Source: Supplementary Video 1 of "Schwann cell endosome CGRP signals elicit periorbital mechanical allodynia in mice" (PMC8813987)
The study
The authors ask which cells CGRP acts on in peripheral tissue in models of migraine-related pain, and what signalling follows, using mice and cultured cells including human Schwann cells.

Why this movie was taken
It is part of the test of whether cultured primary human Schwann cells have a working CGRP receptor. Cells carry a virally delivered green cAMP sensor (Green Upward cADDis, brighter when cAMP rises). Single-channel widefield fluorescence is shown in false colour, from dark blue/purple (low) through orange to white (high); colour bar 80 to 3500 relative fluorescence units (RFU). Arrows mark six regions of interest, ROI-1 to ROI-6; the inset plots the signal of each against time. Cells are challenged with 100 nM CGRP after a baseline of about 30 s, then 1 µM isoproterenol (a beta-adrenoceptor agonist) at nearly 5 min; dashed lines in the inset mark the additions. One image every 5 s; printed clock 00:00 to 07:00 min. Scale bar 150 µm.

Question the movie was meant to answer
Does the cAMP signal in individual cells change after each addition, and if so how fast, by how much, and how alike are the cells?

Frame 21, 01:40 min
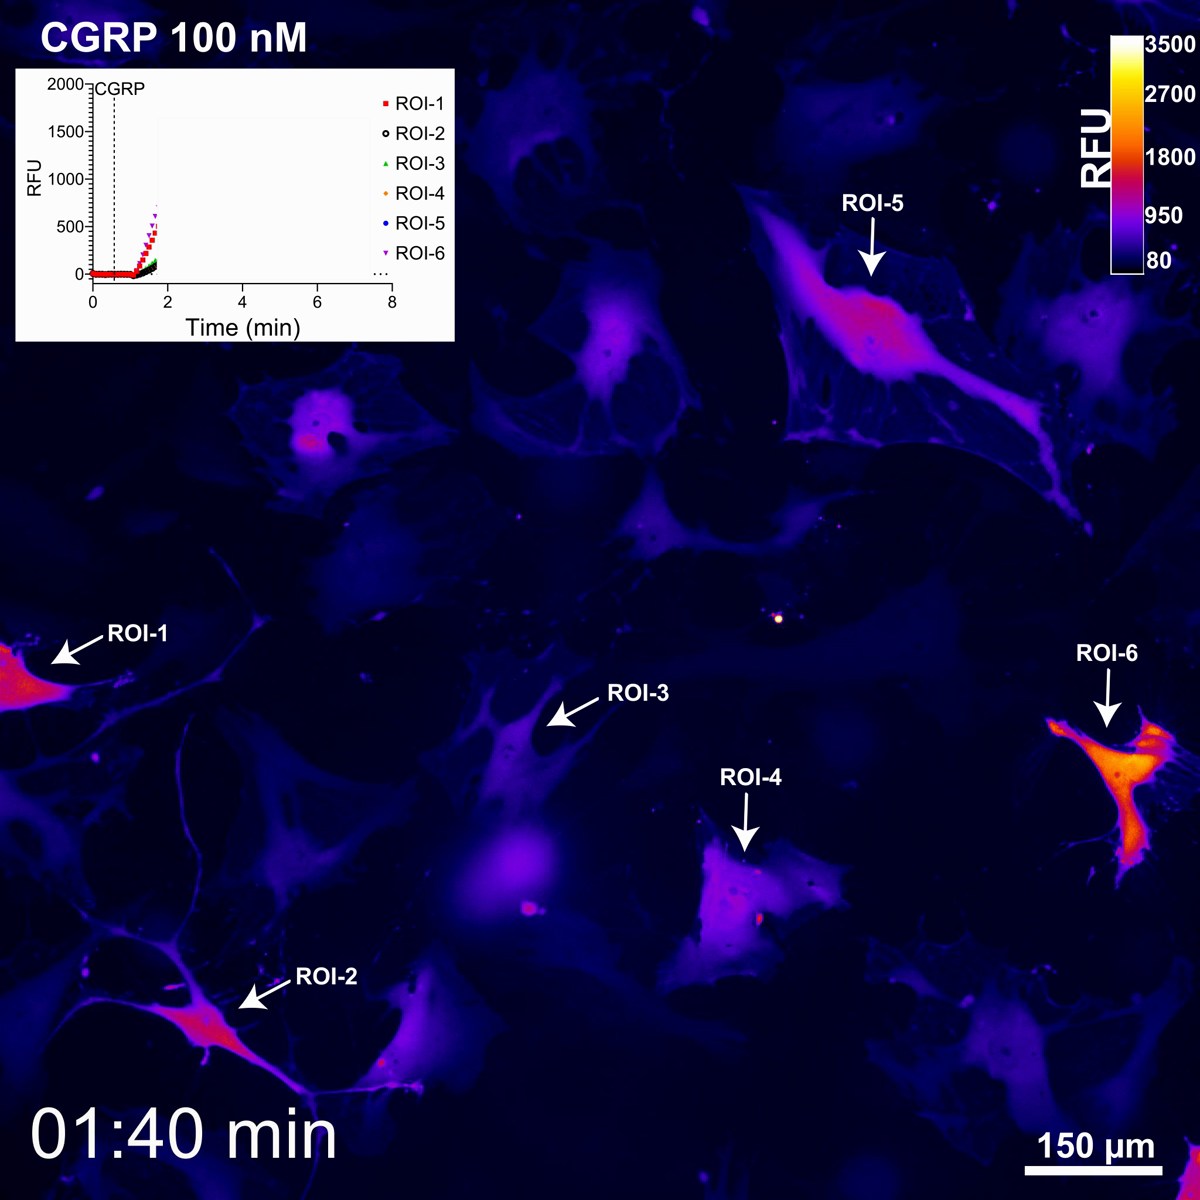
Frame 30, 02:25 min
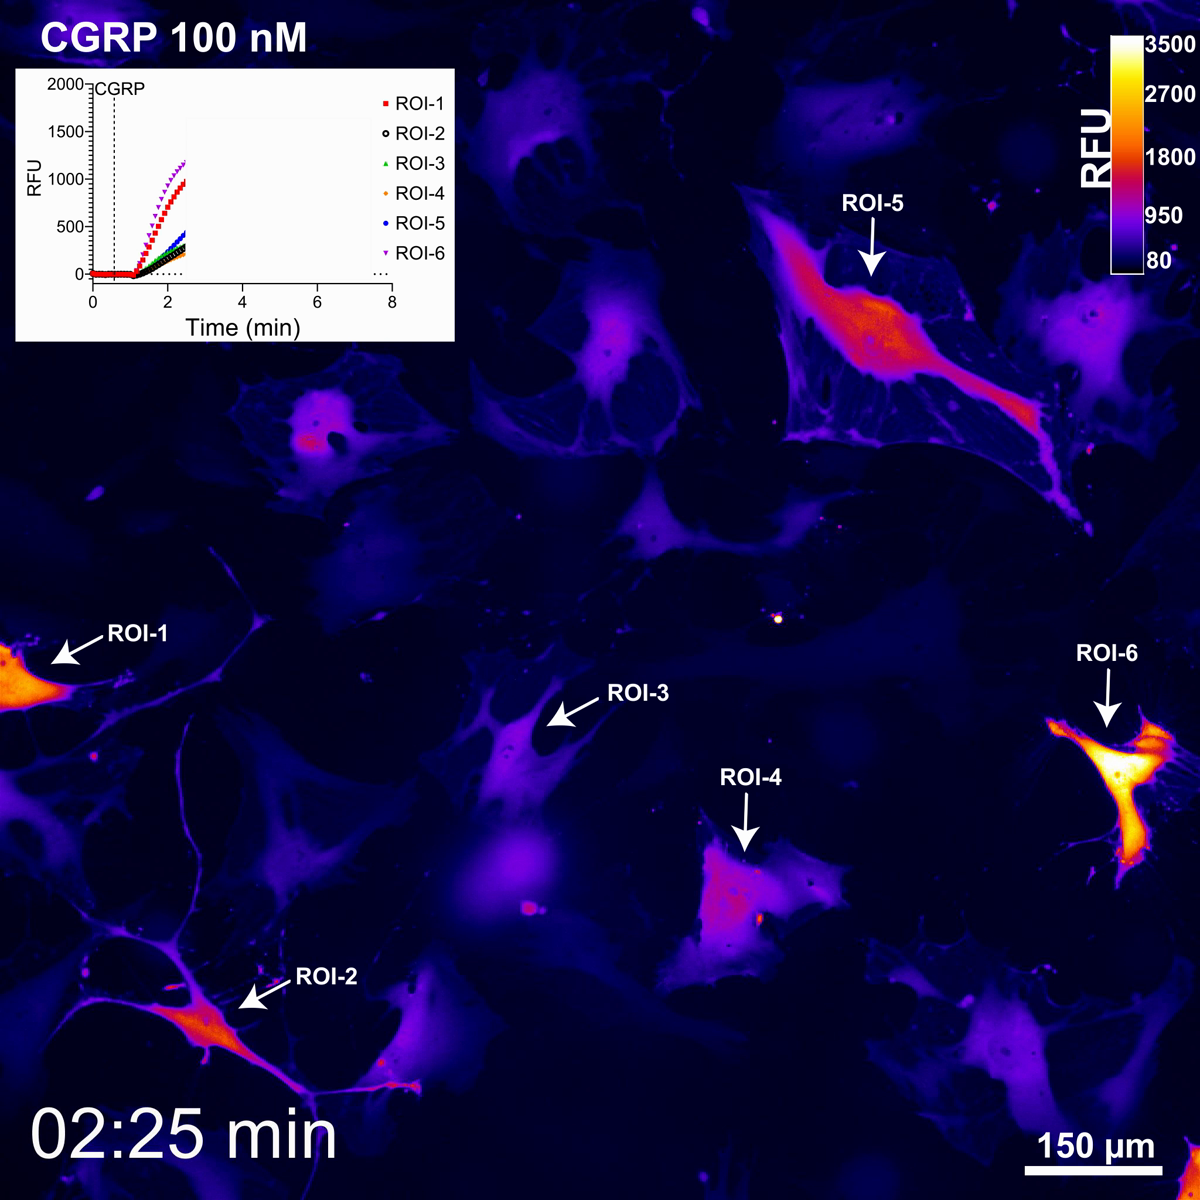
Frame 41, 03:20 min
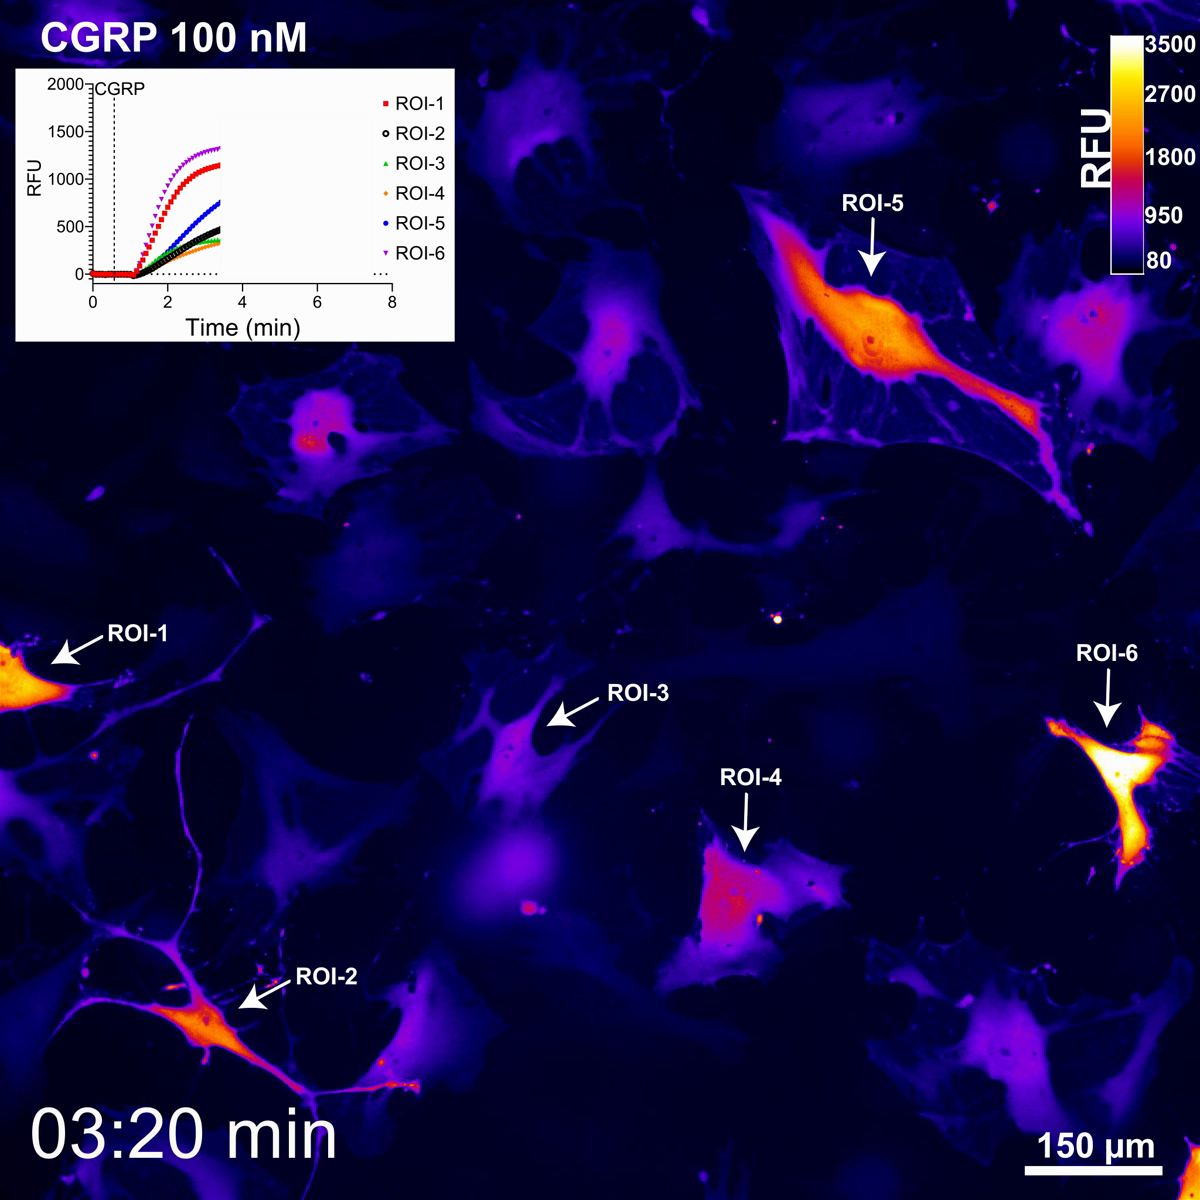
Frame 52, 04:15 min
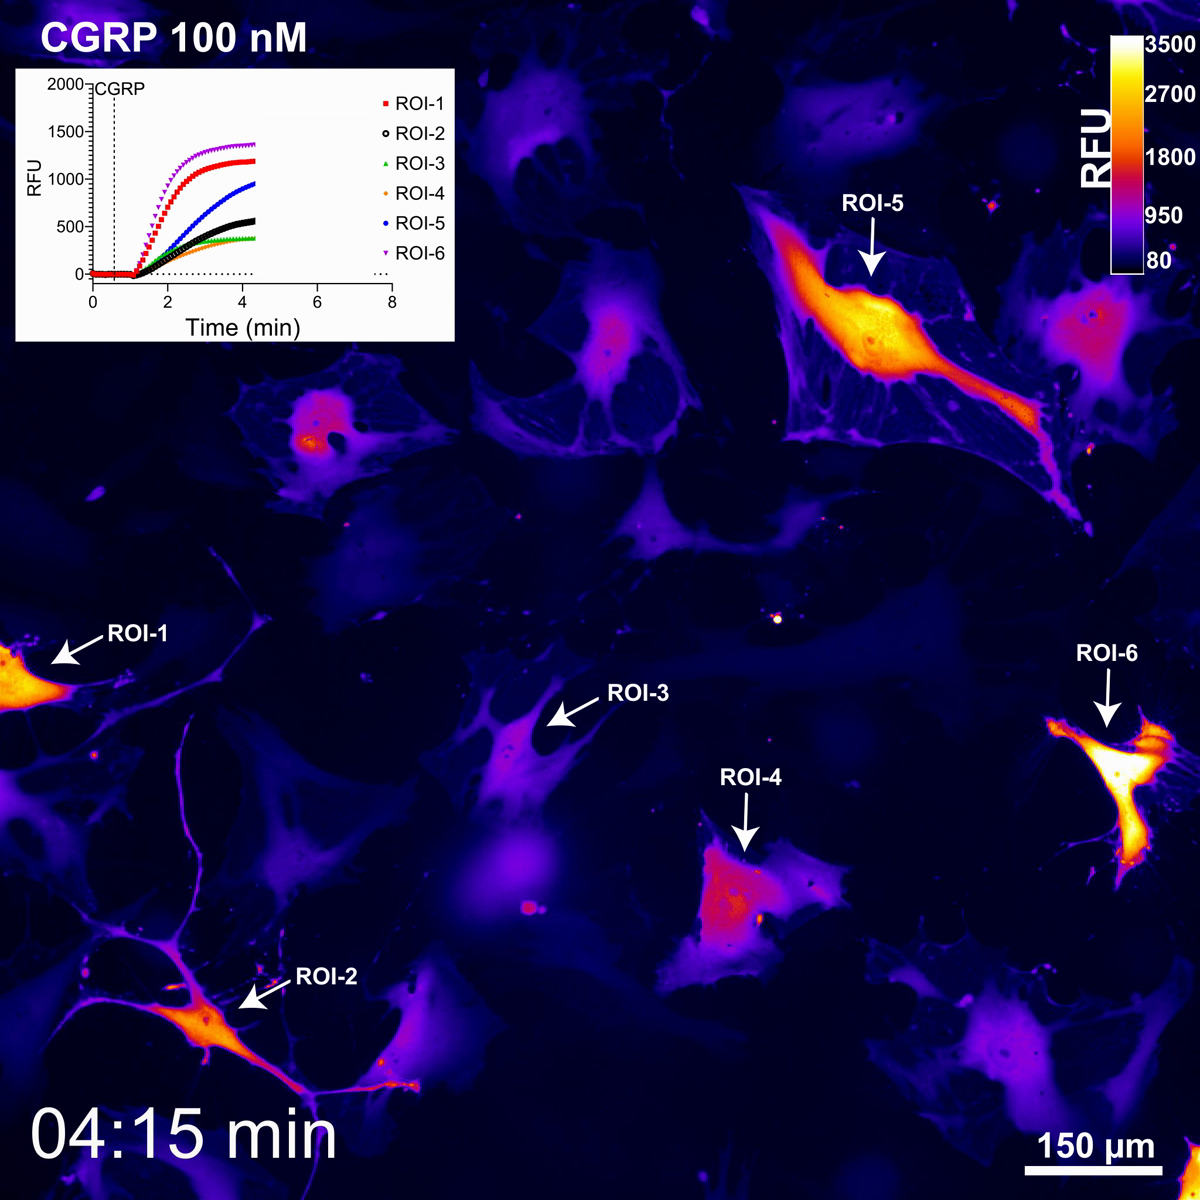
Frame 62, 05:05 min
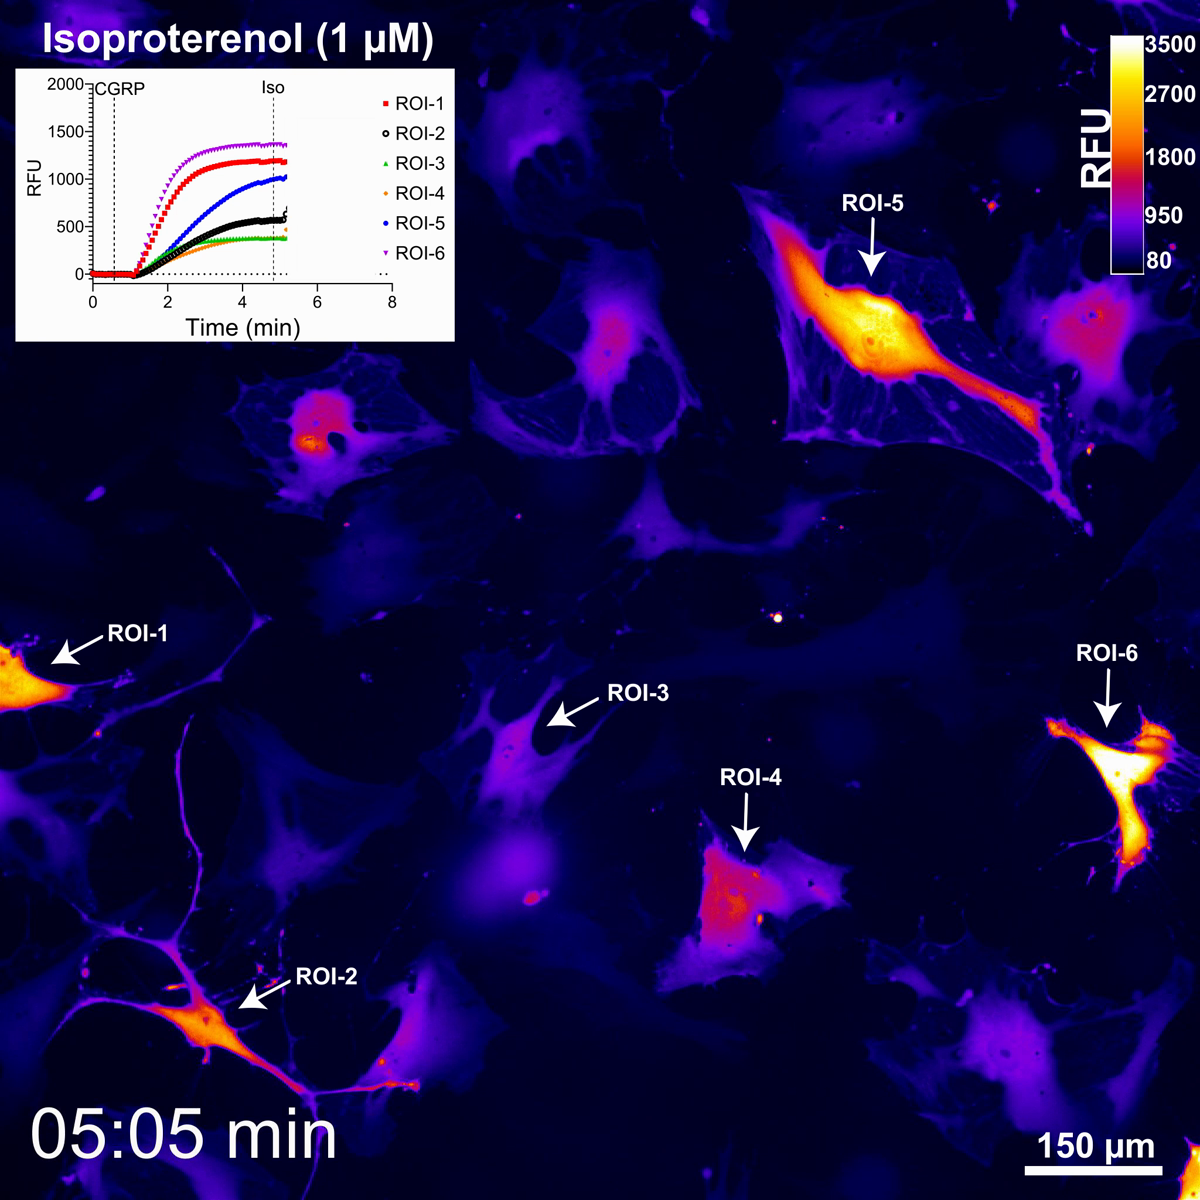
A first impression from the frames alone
One culture seems to hold CGRP-dominant and isoproterenol-dominant cells, interspersed. Seen: several cells climb quickly with CGRP and barely move with isoproterenol. The vacuolated cell, its spread neighbour and the cell beside ROI-2 do the reverse, creeping up weakly under CGRP and then roughly doubling or more with isoproterenol. The two kinds lie side by side, so ligand delivery is a poor explanation. Many isoproterenol-dominant cells are broad and lamellar (ROI-4 leans this way), while many CGRP-dominant cells are compact with slender processes. The match is imperfect: ROI-2 is slender but slow to CGRP, and the lower-right cell is broad but CGRP-responsive. Inference: this could reflect Schwann cell states, for example more or less dedifferentiated, with different CLR/RAMP1 to beta-adrenoceptor ratios, or contaminating fibroblast-like cells. The weak isoproterenol response of the CGRP-dominant cells may be partly a sensor ceiling. The weak CGRP response of the others cannot be, because their sensor had room.

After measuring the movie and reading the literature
Neighbouring human Schwann cells differ widely in CGRP response
In one filmed field of 23 cultured human Schwann-culture cells, neighbours differed about ten-fold in how strongly the pain peptide CGRP raised a cAMP signal, while the apparent second class that ignores isoproterenol is probably mostly cells whose sensor CGRP had already driven close to its maximum.

Does this Schwann cell culture contain two kinds of cell, one tuned to CGRP and one to isoproterenol? The deciding tests (reversed order, a forskolin maximum, staining of the same field) cannot be run on this movie, and no other movie measures cAMP. Everything rests on 23 cells in one field.

The pattern is real. I converted false colour to RFU with the movie's colour bar and checked it against the inset. CGRP responses ran from 0.32-fold to 3.65-fold. Five of 23 cells stayed below 0.7-fold, then reached 2.2-2.9-fold with isoproterenol. Six of 23 gained only 0.09-0.21 after CGRP, among them ROI-1, ROI-3 and ROI-6. Background and bright-core checks kept the ranking, and a bright out-of-focus blob stayed flat.

The two-class reading is weaker. Cells finished at a similar level whatever CGRP did: coefficient of variation 0.13, against 0.51 for CGRP. Shuffling isoproterenol gains between cells never gave such uniform endpoints in 10,000 trials. Isoproterenol gain therefore mostly reflects sensor range left unused, and a cell near its maximum cannot show whether it has beta-adrenoceptors. In the paper, CGRP matches forskolin on this sensor (Fig. 4a) but reaches only about half the forskolin level in a separate cAMP assay, which fits saturation.

Some measurements oppose this. Of seven cells with similar CGRP fold, three gained 0.09-0.14 and four gained 0.46-0.68, so one common ceiling does not explain those three. The raw CGRP share looks two-lumped, although a single smooth population gives that in 57% of simulations. My cluster test would miss classes three standard deviations apart three times in four. Two classes are therefore unproven, not disproved.

What survives is a wide difference in CGRP responsiveness. The five weak cells had sensor range and answered isoproterenol 6.5-15 times more steeply, so cyclase and sensor worked. Low CGRP receptor or poor coupling is inferred, not seen. Contaminating fibroblasts remain possible: the commercial cells were used up to 12 passages without further authentication, and such cultures are prone to overgrowth. The proposed link to cell shape was not found; an apparent link to area disappeared once area was made independent of brightness.

The paper describes only a prompt, sustained CGRP response with population curves; isoproterenol is not in its text. The inset plots six cells, none of the five weakest, in absolute RFU. Uneven GPCR expression between like cells is known in vascular cells. I found no such report for CGRP in Schwann cells, in a limited search.

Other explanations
1. Two cell types with reciprocal CLR/RAMP1 and beta-adrenoceptor levels. For: 3 of 7 matched cells barely gained with isoproterenol; raw share bimodal; cluster test underpowered. Against: where room exists (17 cells) normalised CGRP and isoproterenol rates are not inversely related (rho +0.37, p 0.14); 11 of 23 cells are intermediate. 0.2.

2. Contaminating fibroblast-like cells are the weak responders. For: commercial HSCs used up to 12 passages, without further authentication; overgrowth is a known problem (PMC7595160). Against: no link to shape or brightness-independent area, though shape separates these types poorly. No marker. About 0.25 as a contributor.

3. Uneven ligand delivery. For: onset of CGRP rise varies 70-110 s. Against: late onset goes with shallow slope; neighbours differ; no spatial clustering detected (Moran p 0.22, small n). 0.05.

4. Sensor expression or background. Against: CGRP share is unchanged by background choice; baseline against CGRP fold rho -0.29, p 0.18. Dim-cell folds remain less certain. 0.05.

5. Lower cyclase or higher phosphodiesterase in weak cells. Against: all 5 reach 2.2-2.9-fold with isoproterenol. Compartments, or priming by the small CGRP rise, remain possible. 0.1.

6. CGRP pre-treatment desensitising the isoproterenol response. Order is fixed, so not testable; would predict the same trade-off. 0.1.

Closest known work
Nearest opened: PMC8813987 (the source): same experiment, six cells in an inset, heterogeneity not discussed. Left as new: fold responses of 23 cells, including 5 weak CGRP responders that are not marked, and the ceiling caveat.

PMC5481776 (opened): single-cell profiling shows highly heterogeneous GPCR expression in primary vascular cells; Calcrl was tested, and was homogeneous in endothelial cells. Same general idea; expression, not cAMP; not Schwann cells.

PMC10525138 (opened): same green upward cADDis sensor in rat trigeminal neurons; isoproterenol 10 nM peak F/F0 1.66, CGRP 1 µM 1.43, as group means. No paired per-cell comparison in the passages read.

PMC7595160 (opened): fibroblasts persist in human Schwann cultures and both types vary in shape. Supports the contamination rival.

PMC4834722 and PMC3475707 (abstracts only): forskolin in Schwann cells; beta-adrenergic cAMP imaging in smooth muscle. Ten searches of a limited corpus found no single-cell CGRP against beta-agonist comparison in Schwann cells.

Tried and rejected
Two clusters: favoured only for the raw CGRP share, which a unimodal logit model reproduces in 57% of simulations; test power is low. Area: an apparent link in 17 interior cells (rho 0.60, uncorrected p 0.011) vanished with a brightness-independent area (rho -0.02). Spatial clustering and x/y gradient: not detected. Drift and background change: none. Brightness bleed: flat control blob. Logit isoproterenol slopes were not used, because scaling to each cell's own final value makes them fall near the ceiling by construction. Isoproterenol gain above the extrapolated CGRP trend was small but positive (0.05-0.11) in all 6 low-gain cells; it cannot be told from slow creep. Rim pixels gave noisier folds (final CV 0.31) but the same ranks (rho 0.98). A shared dip of about 2-8% near CGRP addition is probably optical or dilution.

